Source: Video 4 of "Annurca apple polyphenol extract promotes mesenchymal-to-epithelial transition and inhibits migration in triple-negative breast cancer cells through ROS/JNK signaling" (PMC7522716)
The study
The authors scratch confluent layers of two human triple-negative breast cancer cell lines, MDA-MB-231 (mesenchymal-like, highly invasive) and MDA-MB-468 (basal-like, less invasive), film the wound with or without APE, and test whether the extract affects cell migration, cell shape and related marker proteins.

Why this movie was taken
It belongs to a dose series in MDA-MB-231 cells (control, 100, 200 and 300 µM catechin equivalents, EqC); by its number and the supplementary list this is the 300 µM EqC APE dish, the highest dose. The monolayer was scratched with a pipette tip, washed, and incubated with APE. Single panel, phase contrast, 5× objective, no fluorescent marker; one field with the cell-free wound between two cell sheets. Frames are 20 min apart; the printed clock runs from 00:00 to 28:00 h:m. Scale bar 200 µm.

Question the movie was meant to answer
How do the wound edges and the cell-free area change over time in MDA-MB-231 cells at this APE dose?

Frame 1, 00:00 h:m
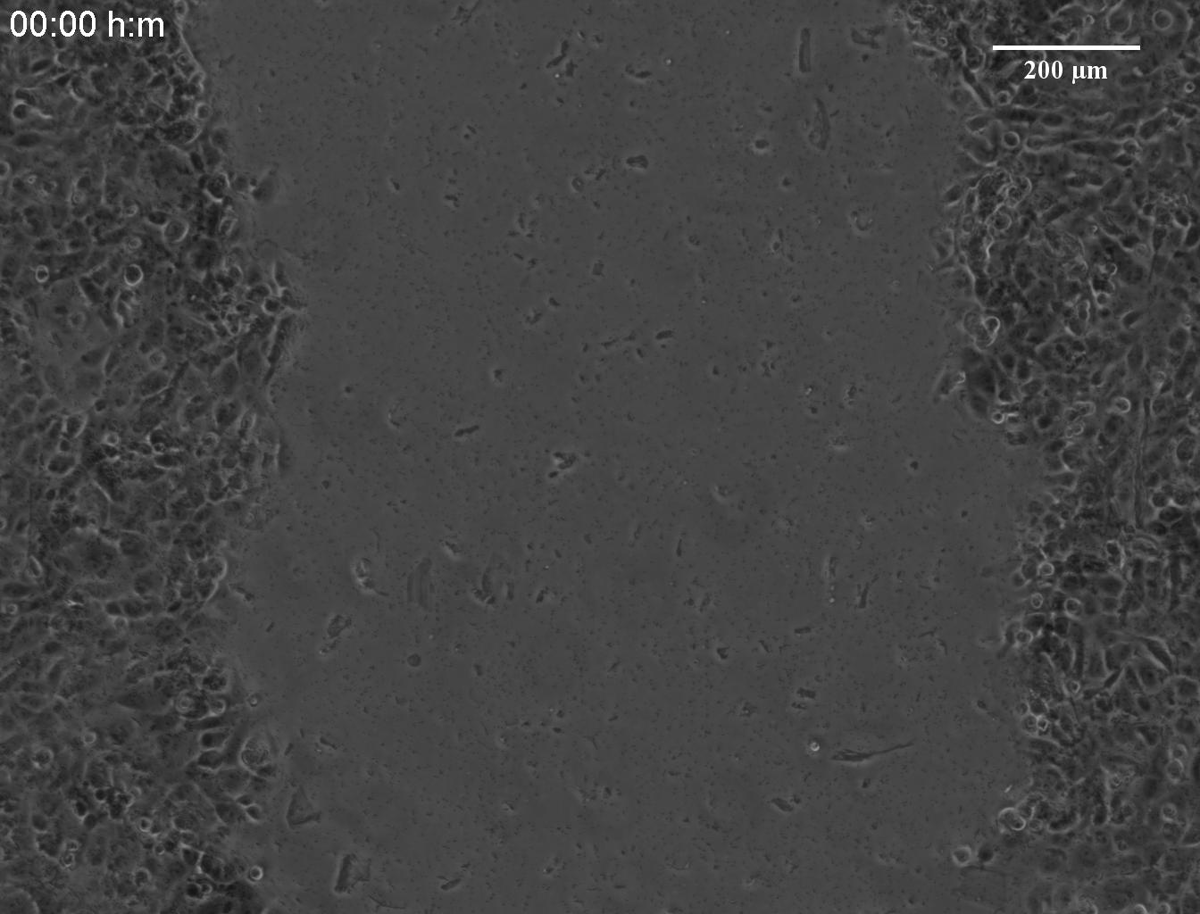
Two facing sheets of MDA-MB-231 cells have just lost the neighbours between them, and the cells along each cut edge now have free space on one side. In untreated cultures of this line, that release of contact leads edge cells to polarise: Rac- and Arp2/3-driven actin pushes lamellipodia forward, integrin adhesions grip the substrate, and myosin II pulls up the rear. Because these mesenchymal-like cells have little E-cadherin, they usually advance as loosely connected individuals rather than as a tight epithelial sheet. The experiment asks whether 300 µM EqC of apple polyphenols interferes with that advance; cell division and cell loss could also alter the gap, so closure alone does not measure motility.

At time zero the wound is roughly 1 mm across and almost free of cells, with only a few elongated or angular remnants, probably cells or fragments left behind by the tip. Both sheets are crowded with polygonal and spindle-shaped cells, and scattered rounded, bright-rimmed cells could be mitotic, loosely attached or injured. The edges are ragged, as mechanical tearing would leave them, and few edge cells show a broad, flat protrusion into the gap. This is therefore the baseline, and no drug effect can be read from it yet.

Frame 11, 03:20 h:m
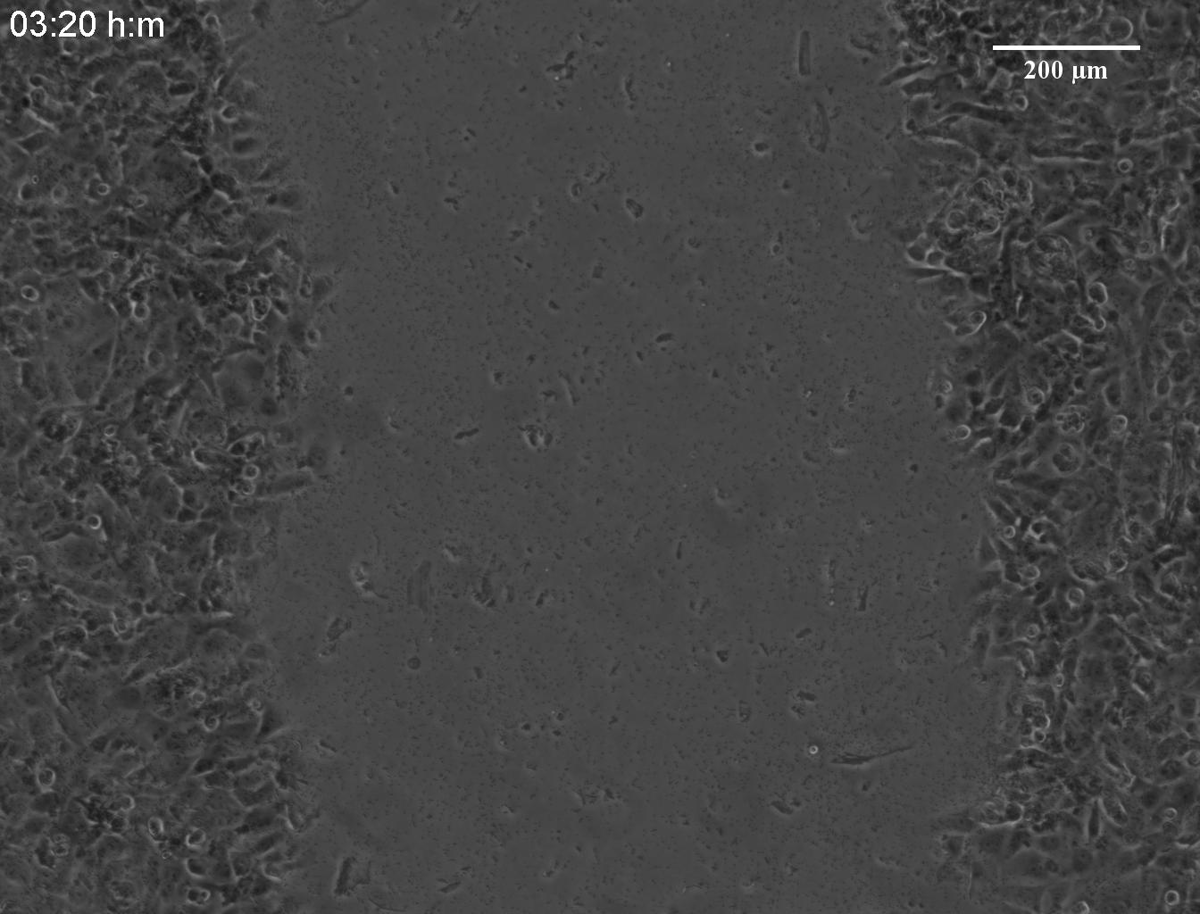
The cells at both cut edges have polarised and begun to crawl into the wound, so this APE dose does not block the early response to lost contact. Edge cells that were angular and packed are now elongated, many tapering into the gap, and both borders have advanced unevenly, by roughly 20 to 70 µm, while remnants on the wound floor stayed put. Little moved in the first 40 minutes; forward-pointing cells are clear by 02:20, although defocus in between hides exactly when they started. The lag probably reflects time to rebuild actin and adhesions at the new free edge.

The front cells remain joined to the crowd behind them, with none yet migrating alone in the gap. Advance this soon probably owes more to spreading and crawling than to division. The sheets show no mass rounding or detachment, arguing against rapid killing, but slowing cannot be judged without the control. The immobile remnants now look more like debris or residue than motile cells.

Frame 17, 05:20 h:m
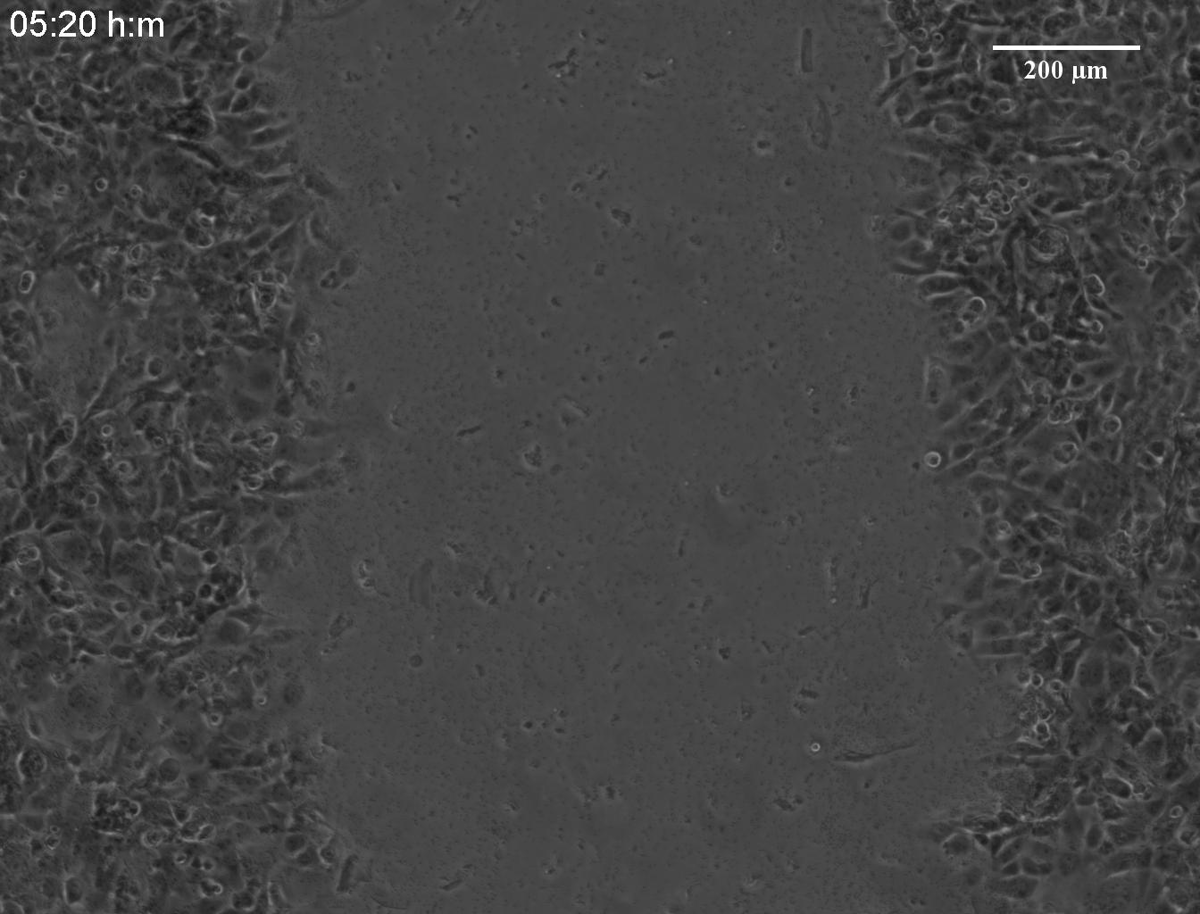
Both sheets keep moving into the wound, so 300 µM EqC still has not stopped migration. Most of each front has gained roughly 10 to 65 µm over these two hours, unevenly but without an obvious pause, while most of the residue on the wound floor has stayed in place.

Polarity now seems to reach beyond the first row. At the upper part of the left-hand border, parallel spindle cells point into the gap, and a dark, branched cell behind them stretches toward the free edge. As leaders vacate space, followers probably gain room to extend and feel altered pulling forces, but phase contrast cannot show the adhesions or traction involved. The front stays loosely continuous, with no clear solitary migrant.

One bright, round cell is prominent at the opposite edge from about 04:00 and remains round at 05:20, shifting slightly with the front. It may be in mitosis or weakly attached; no daughters are visible. Neither sheet shows mass detachment.

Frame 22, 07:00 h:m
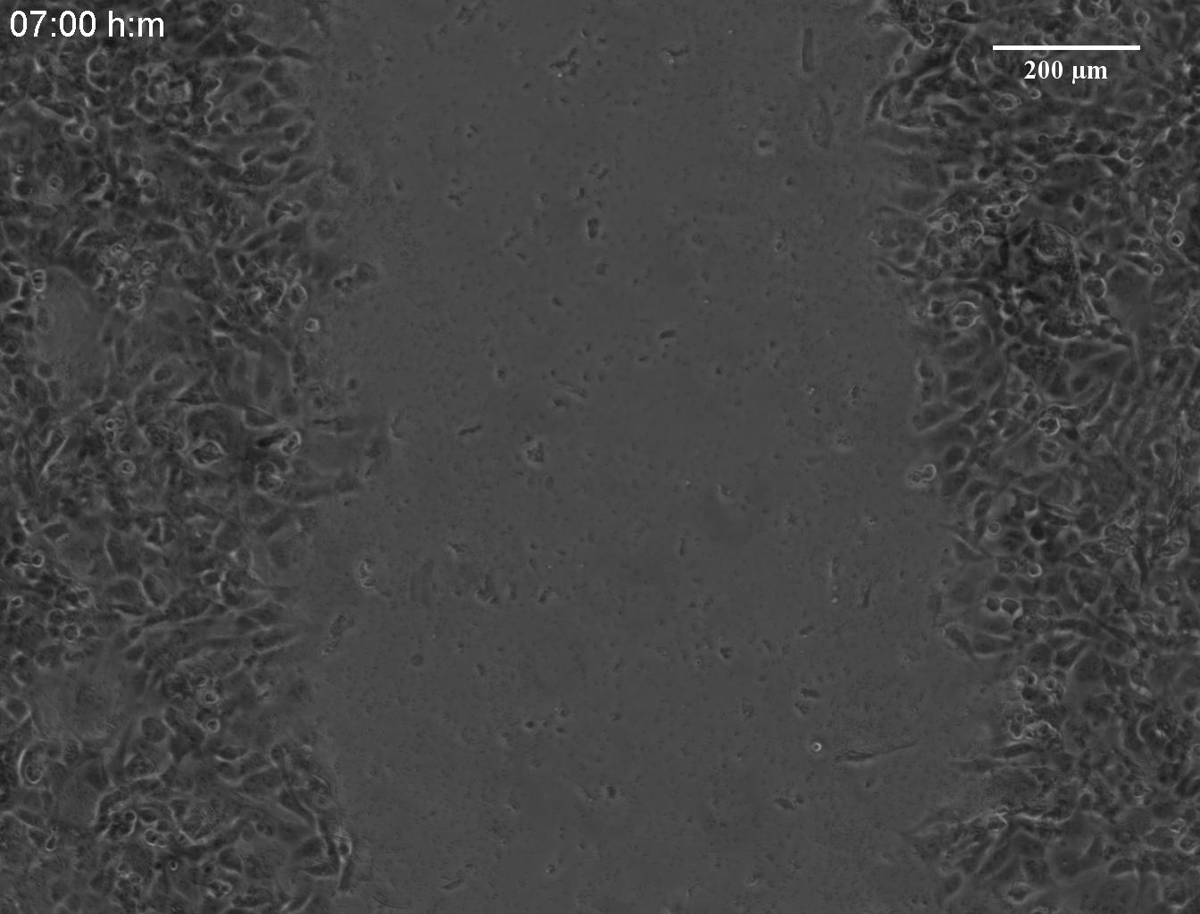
Both fronts are still crawling inward at 300 µM EqC, but unevenly: most of the border gains only about 10 to 30 µm in 100 minutes. Midway down the left-hand edge, a flat, tapered group extends farthest and reaches residue lying on the wound floor. It gets most of the way early, by about 05:40, then mainly fills out behind its tips. This fits lamellipodia extending first and cell bodies following, though actin and adhesions cannot be seen. These leaders stay connected to the sheet, and the gap still has no clear solitary migrant.

The round cell at the opposite edge becomes lobed between 06:40 and 07:00, with an uneven, granular outline. Cytokinesis is possible, but the cell has already been round for about three hours, so blebbing of a stressed or loosely attached cell is at least as likely; spread daughters would be needed to call it a division.

Several clusters of small, rounded or granular cells sit behind both fronts, possibly stressed or loosely attached, but most of each sheet remains spread.

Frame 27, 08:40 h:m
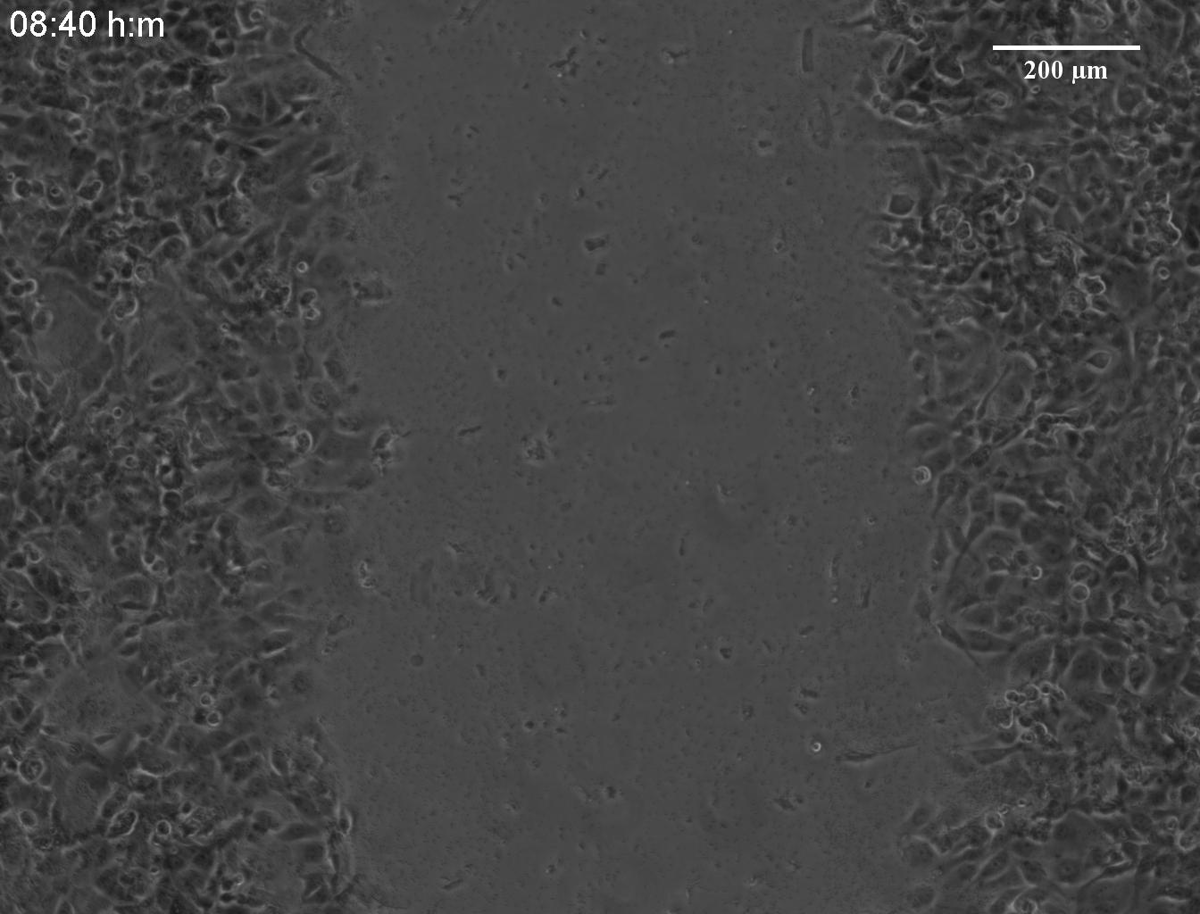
Migration continues at 300 µM EqC, still slowly and unevenly, and the foremost left-hand leader now appears to divide. The clearest gain is along the upper half of the left-hand front, where spindle cells move forward by roughly 20 to 50 µm and fill the recess above the leading group. Much of the opposite front gains about 25 µm or less. Behind part of that edge, cells look broader and less packed, so spreading probably contributes as well as crawling.

The leader pauses beside the residue, which shifts as the cell presses against it: the cell draws in from a flat shape by 08:00, is round and bright at 08:20, and at 08:40 holds two dark bodies side by side. Rounding followed by cleavage within about 40 minutes fits mitosis, although the two bodies have not yet spread. The leader position is therefore given up for a while by cell-cycle rounding, while neighbours behind keep advancing.

At the opposite edge, the lobed cell is a single round body again without daughters, so its lobes were probably blebs. Neither sheet shows mass detachment.

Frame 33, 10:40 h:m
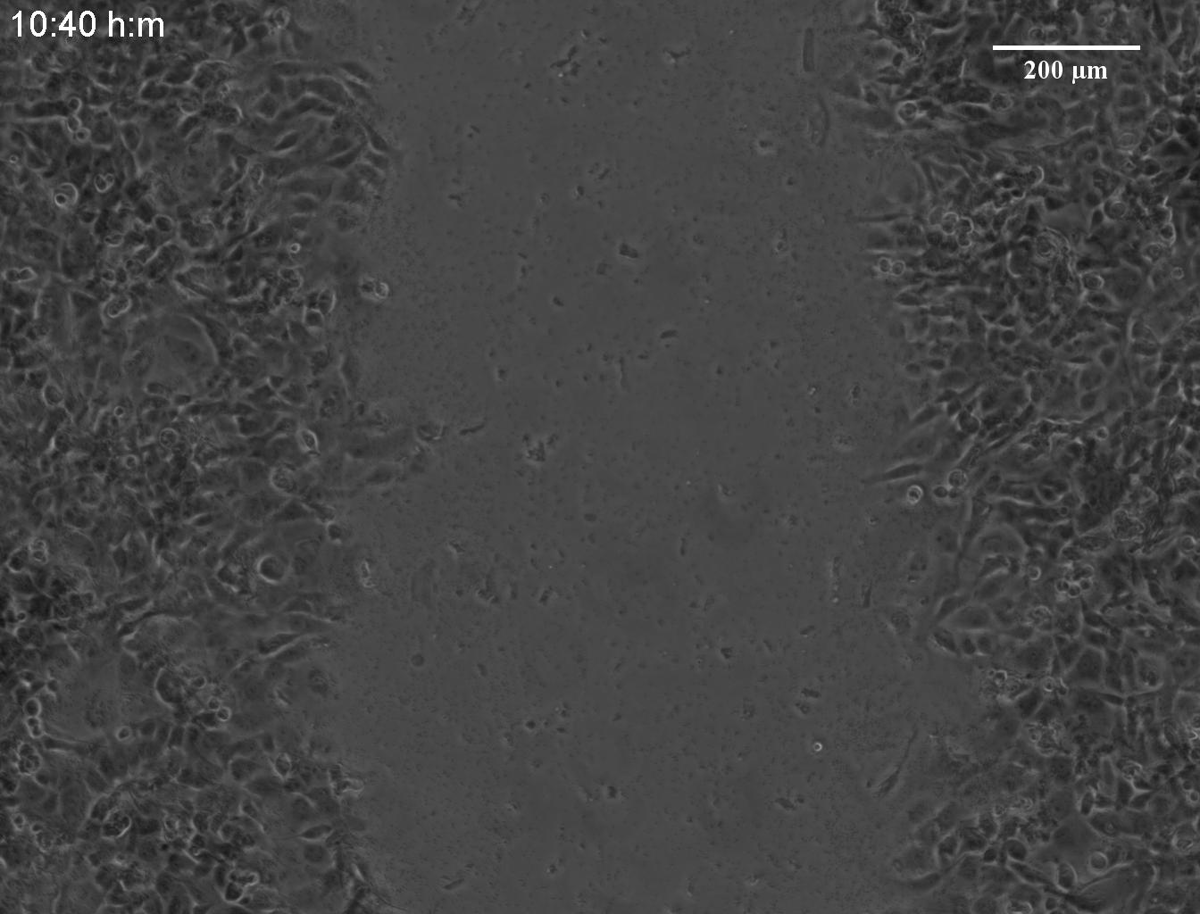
The cells keep migrating and also dividing at the wound edge at 300 µM EqC, so this dose has blocked neither process by now. The upper left-hand cells line up as parallel spindles and gain roughly 30 to 60 µm, and midway down the opposite edge several tapered cells extend past a border that had been blunt.

The divided leader's two bodies flatten by 09:20 to 09:40, and one stretches forward before slowing beside the residue. An upper left-hand edge cell, round by 09:00, shows two bodies at 09:40 that spread as neighbours by 10:20. Below the leading group, another rounds at about 09:20 and splits by 10:00. All three take roughly 40 minutes from rounding to splitting, as normal mitosis would. A cell just ahead of the upper front contracts by 10:20 and shows two bodies at 10:40, but it carries residue, so division is uncertain.

A 105 µm spindle lying ahead of the lower right-hand front since the scratch begins to swing only after a cell from the sheet reaches its end at about 10:00. It turns without changing length, so it is probably a dead remnant being pulled rather than a migrating cell.

The round right-hand cell, if it is the same one, has stayed round for over six hours, too long for normal mitosis. Poor attachment, death or mitotic arrest is likelier.

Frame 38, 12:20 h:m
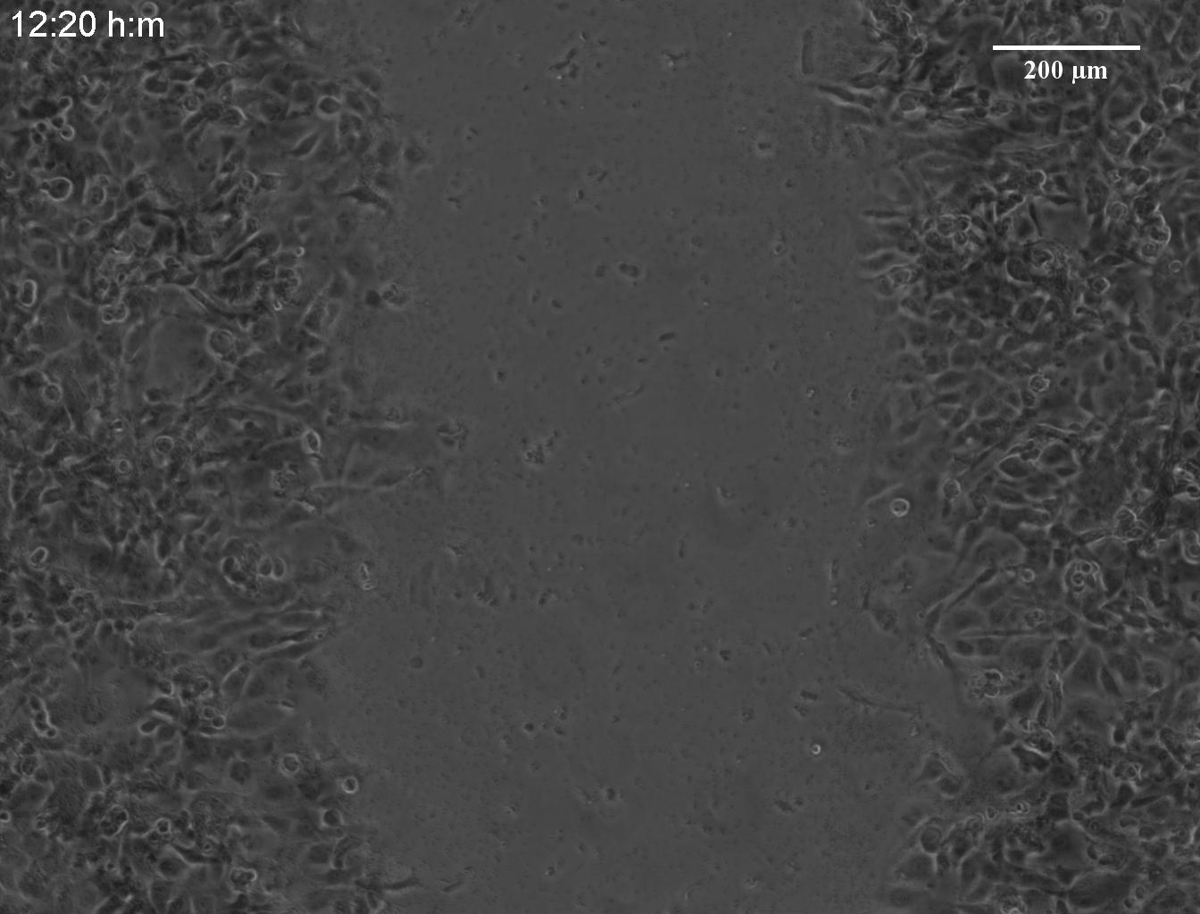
The cells continue to migrate at 300 µM EqC, but gains are patchy, and the gap is still more than 500 µm wide. The upper left-hand leaders move forward by roughly 20 to 40 µm and loosen from parallel spindles into broader, angular cells; one has several protrusions. Competing protrusions probably reduce directional persistence, as might be expected in a line with weak cell-cell adhesion.

Opposite them, near the top, spindle cells reach inward by a similar distance. Lower on that front, the thin spindle swings to lie along the edge by 11:20, then swings out to point into the gap from 11:40. Its length stays near 105 µm and it pivots about the end touching the sheet, so an edge cell is probably dragging it; it should not be counted as the front's own advance. Much of the remaining border gains little. Below the left-hand leading group, the two bodies from the 10:00 division flatten by about 11:20.

The cell ahead of the upper left-hand front now lies as two touching bodies, one dark and compact, the other granular. Neither spreads by 12:20, so slow or failed division, injury, or a cell lying beside residue all remain possible. A prominent round cell persists at the right-hand edge, and neither sheet detaches en masse.

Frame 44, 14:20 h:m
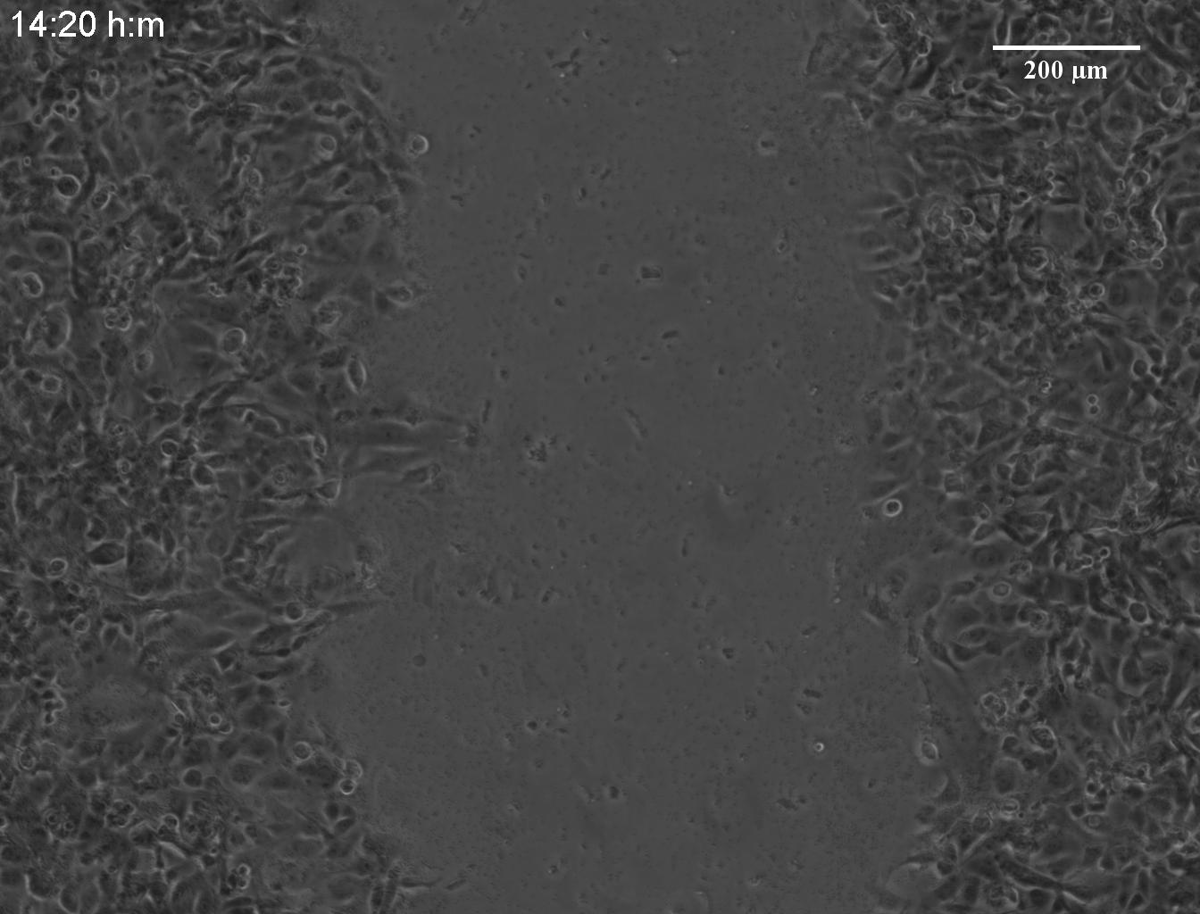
The cells still migrate into the wound at 300 µM EqC, and edge cells still divide, but advance is offset in places by withdrawal. Midway down the left-hand border, the leading cells gain roughly 20 µm at the tip, carrying pieces of residue ahead of them, while a slender cell below extends about 50 µm within 40 minutes. Opposite, the upper spindles have shortened back toward the sheet, probably because adhesions failed to hold as the rear contracted. The thin spindle on the lower right swings back against the sheet by 12:40 and is no longer distinct by about 13:20, as expected of something pulled in by its neighbours.

Near the upper left-hand edge, the branched cell rounds by 13:00, splits by 13:40, and leaves two dark, elongated bodies lying end to end at 14:00. That is a division, about 40 minutes from rounding to splitting, with daughters that spread at once. A neighbour at the front rounds by 13:40 and remains round.

The dark body ahead of that front spreads into an angular cell as the edge reaches it, so it was alive. The right-hand edge cell, if it is the same one, has been round for about ten hours, making normal mitosis very unlikely.

